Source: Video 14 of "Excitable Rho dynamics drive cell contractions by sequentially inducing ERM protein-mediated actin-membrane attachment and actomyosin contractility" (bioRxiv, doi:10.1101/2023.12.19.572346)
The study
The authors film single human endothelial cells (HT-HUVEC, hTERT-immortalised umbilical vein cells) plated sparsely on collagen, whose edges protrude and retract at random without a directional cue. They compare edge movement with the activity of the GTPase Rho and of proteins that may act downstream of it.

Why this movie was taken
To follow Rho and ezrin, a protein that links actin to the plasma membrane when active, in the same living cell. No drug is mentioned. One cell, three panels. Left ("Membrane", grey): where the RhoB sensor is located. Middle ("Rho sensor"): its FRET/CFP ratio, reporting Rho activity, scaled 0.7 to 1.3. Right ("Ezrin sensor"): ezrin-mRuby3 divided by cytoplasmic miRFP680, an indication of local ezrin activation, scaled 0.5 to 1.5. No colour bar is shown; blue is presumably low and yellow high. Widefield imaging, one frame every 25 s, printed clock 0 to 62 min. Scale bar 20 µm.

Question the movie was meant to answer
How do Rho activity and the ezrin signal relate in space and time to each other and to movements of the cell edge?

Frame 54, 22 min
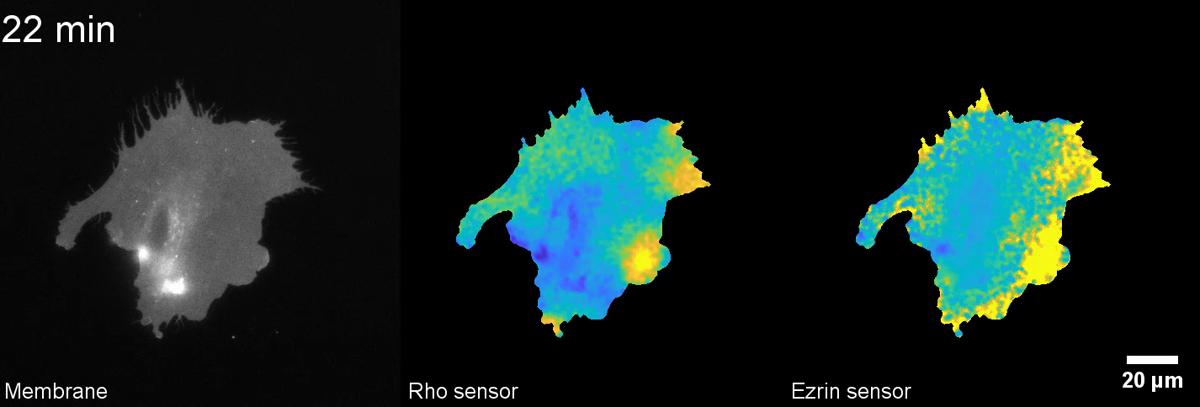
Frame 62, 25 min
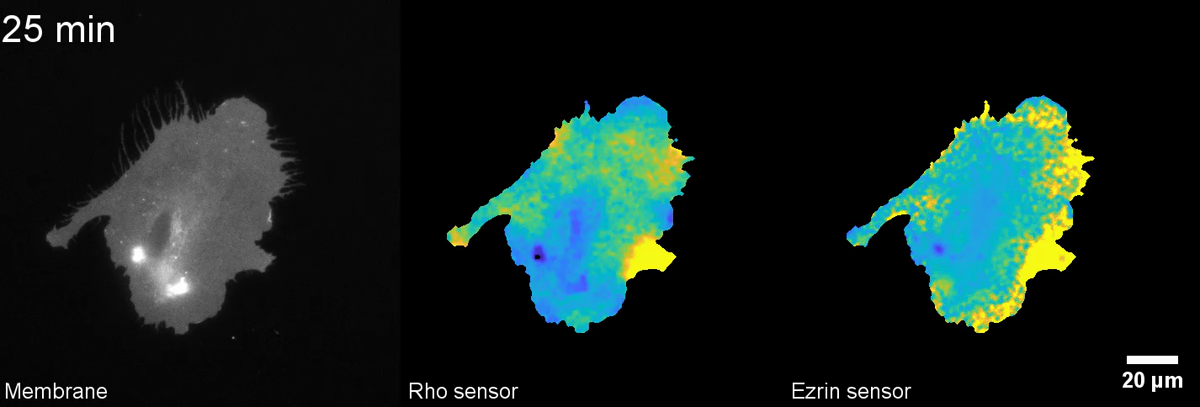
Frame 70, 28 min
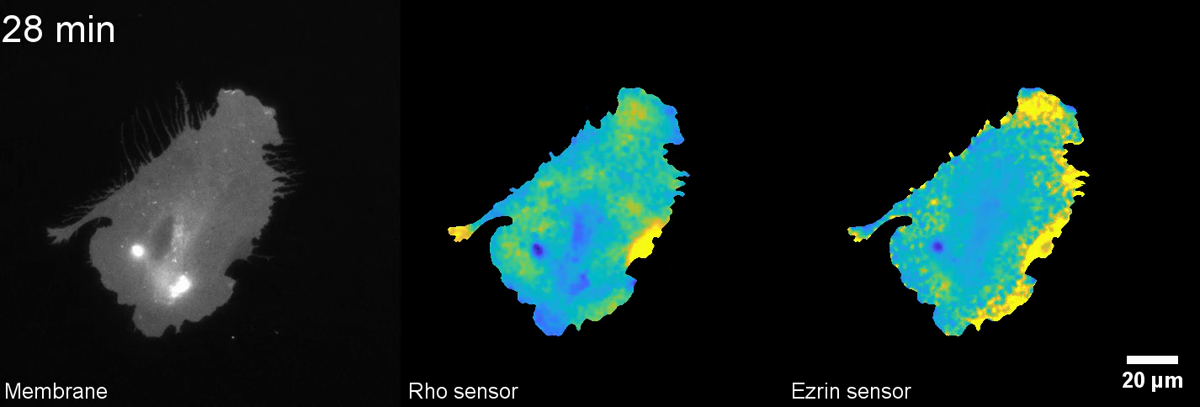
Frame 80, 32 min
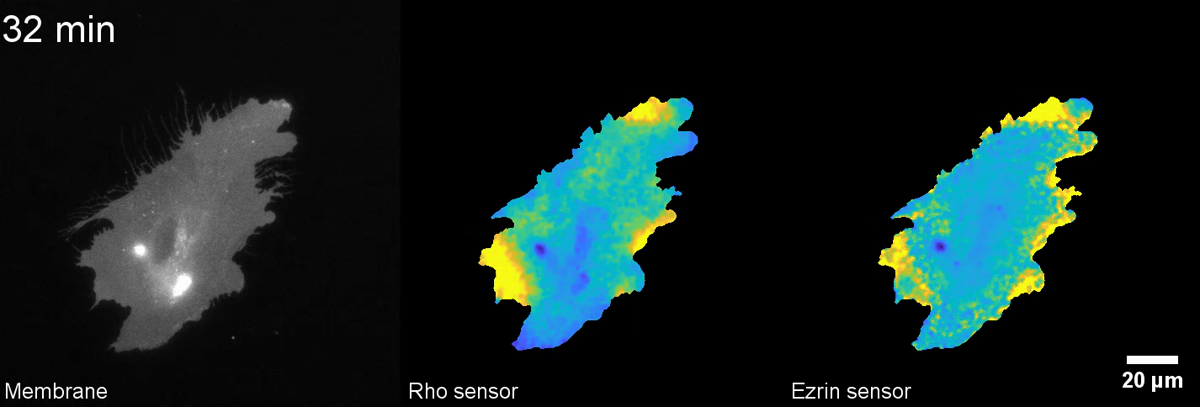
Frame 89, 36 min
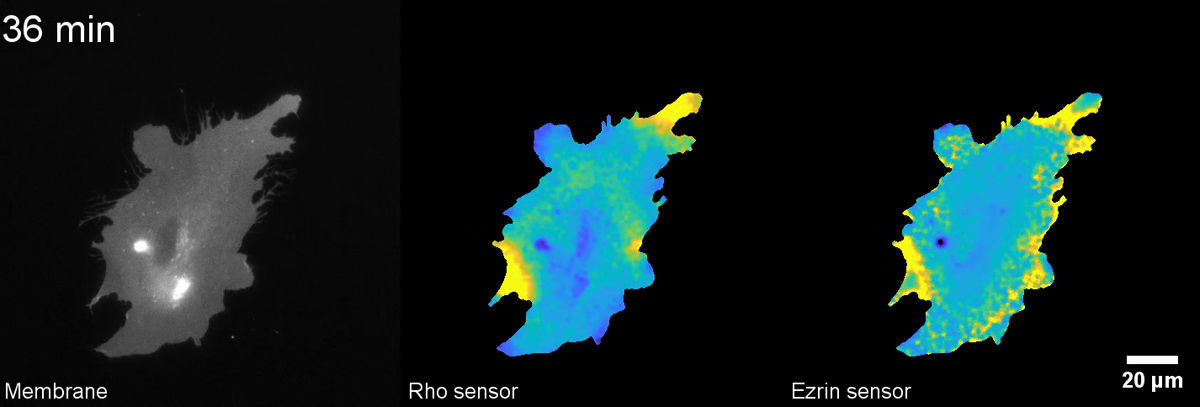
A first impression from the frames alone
One Rho domain may persist for about 30 min, shrink, reignite and travel along the perimeter. Seen in frames: the notch focus (frames 52-60) becomes a marginal strip (69-81), then a small focus (86-90). It re-expands into the small notch lobe (94-98), extends as a flank band (106-111) and gathers in the corner (115-120), leaving a small remnant at 124-128. The notes treat this as successive pulses, yet at the sampled times a Rho-raised patch links most of them. Inference: a contracted site may keep a Rho source that seeds the next contraction, a short local memory in a cell that otherwise looks random. Persistent GEF or myosin accumulation, or a travelling excitable wave, could explain it.

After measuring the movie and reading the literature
Chained Rho pulses, not a remembered contraction site
In one cell, a bright patch of Rho activity that looks like a single 30-minute domain is better read as three contraction pulses in neighbouring, newly extended lobes joined by a weak bridge; the one spent site followed closely goes dark while its neighbour lights up.

Two results limit this report. The test of a lateral relay between neighbouring lobes was not significant (5 of 14 pulse endings v 2.9 by chance, p=0.11; 0 of 11 at a stricter threshold; 1 of 18 in three other movies). And the weak bridge in the chain never falls to the cell median.

Rho in these endothelial cells switches on when a protruding edge turns to retract. The reader saw bright Rho at one stretch of margin from about 21 to 53 min and proposed that a contracted site keeps a Rho source that seeds the next contraction.

The stages are real, but they are not one site. The notch focus becomes a strip on a retracting flank. Just below, a new lobe has been extending with low Rho. In frames 89-94 the strip fades while Rho appears at the lobe's neck and fills it; the peak moves about 8 µm in about 2 min. The old flank drops from 1.19 to 0.94 and later 0.82 (median 0.97) while the lobe rises from 0.92 to 1.22. In frames 103-106 the next flank and corner brighten together from the interior. The track breaks at thresholds of 1.10 or above, with a trough near 2 MAD, and 21% of random placements give a chain of 30 min or more.

Memory is not supported. In this cell 10 of 13 spent sites are below the median 3-8 min later (6 of 10 at the stricter threshold); 3 are not, and 5 of 14 re-ignite. That is about the chance rate: 0.39 v 0.35 here, with no excess in Videos 4 and 9 and an excess in Video 10 (0.28 v 0.15); synthetic memory gives 0.98 v 0.36. Pulses here start where the edge had been protruding (10 of 13), which fails in Video 4 (3 of 9) and is even in Video 10 (2 of 4).

The source paper holds most of this. Fig. 5e maps what appears to be this cell; ROI 1 and ROI 2 match the two ends of the chain and are analysed as separate protrusion-retraction events, with Rho near 0.9 before the second. Figs 3i, 3j and 4 report pulses, a propagating wave and an excitable loop. The published version says the same.

I conclude, for this one cell: sequential pulses in neighbouring lobes. What is seen is the order of brightening and fading. Whether one patch ignites the next, and by what mechanism, is untested.

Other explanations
(1) Persistent Rho source or memory at the spent site: about 8%. For: bridge never at baseline; junction windows +0.19 at 3-8 min; Video 10 re-ignition 0.28 v 0.15. Against: flank itself goes to 0.82 in the lab frame; no re-ignition excess in main, Video 4 or Video 9.
(2) One travelling wave from notch to corner: about 12%. For: peak moves about 8 µm in about 2 min at one junction; Video 9 shows such waves. Against: flank and corner brighten together from the interior; the track stalls at windows 140-150 for about 20 min.
(3) Lateral relay, a fading patch igniting the next lobe: about 12% as a rule of this cell. For: the frame 89-94 hand-over. Against: 5 of 14 endings v 2.9 expected by chance, p=0.11; 0 of 11 at the stricter threshold; 1 of 18 in three other movies.
(4) Unrelated pulses that happen to adjoin: compatible with all the nulls (p 0.11-0.21) and contained in the best explanation.
(5) Display artefact: clipping hides the bright phases, not the trough. Edge-thickness bias is unlikely as the sole cause because thin new lobes start low (0.81-0.93).
Probabilities are judgements; (3) and (4) overlap with the best explanation.

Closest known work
Nearest: PMC11378911 (opened at search hits), the published version of the source: same cells and sensor, pulses, propagating Rho/retraction waves, NM2 negative feedback. Left as new: only the description of this one chain and the negative memory test; no new mechanism.
PMC7380942 (opened at search hits): propagating RhoA/Rac1 waves with an excitable regime. Differs: waves run front to rear in a polarised cell, not between neighbouring lobes.
PMC7710677 (abstract only): local Rho contraction pulses with GEF-H1 positive feedback. Same pulse logic; no relay stated in the abstract.
PMC8942371 (abstract only): high RhoA-GTP precedes retractions. Same per-lobe cycle; no relay stated in the abstract.

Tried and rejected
Came out against my own reading: relay test not significant and absent in other movies; protrusion-before-onset only in the main cell; junction windows never back to median; Video 10 re-ignition excess. Onsets are not nearer to existing hot windows than random (34.9 v 26.7 windows), but that test merges continuous spread. Fixed-threshold persistence fails at 1.10 and above. Chain-length null p=0.19-0.21.
Could not be run: raw ratio data, many cells, optogenetic re-stimulation.
Limits: windows are not material points; window-events in a check are not independent; several tests and thresholds were tried without correction. In Video 9 the scale bar was misread (199 px instead of about 60), so its edge band is about 6 µm deep; the hot/cold counts and velocity signs survive, speeds are not used.

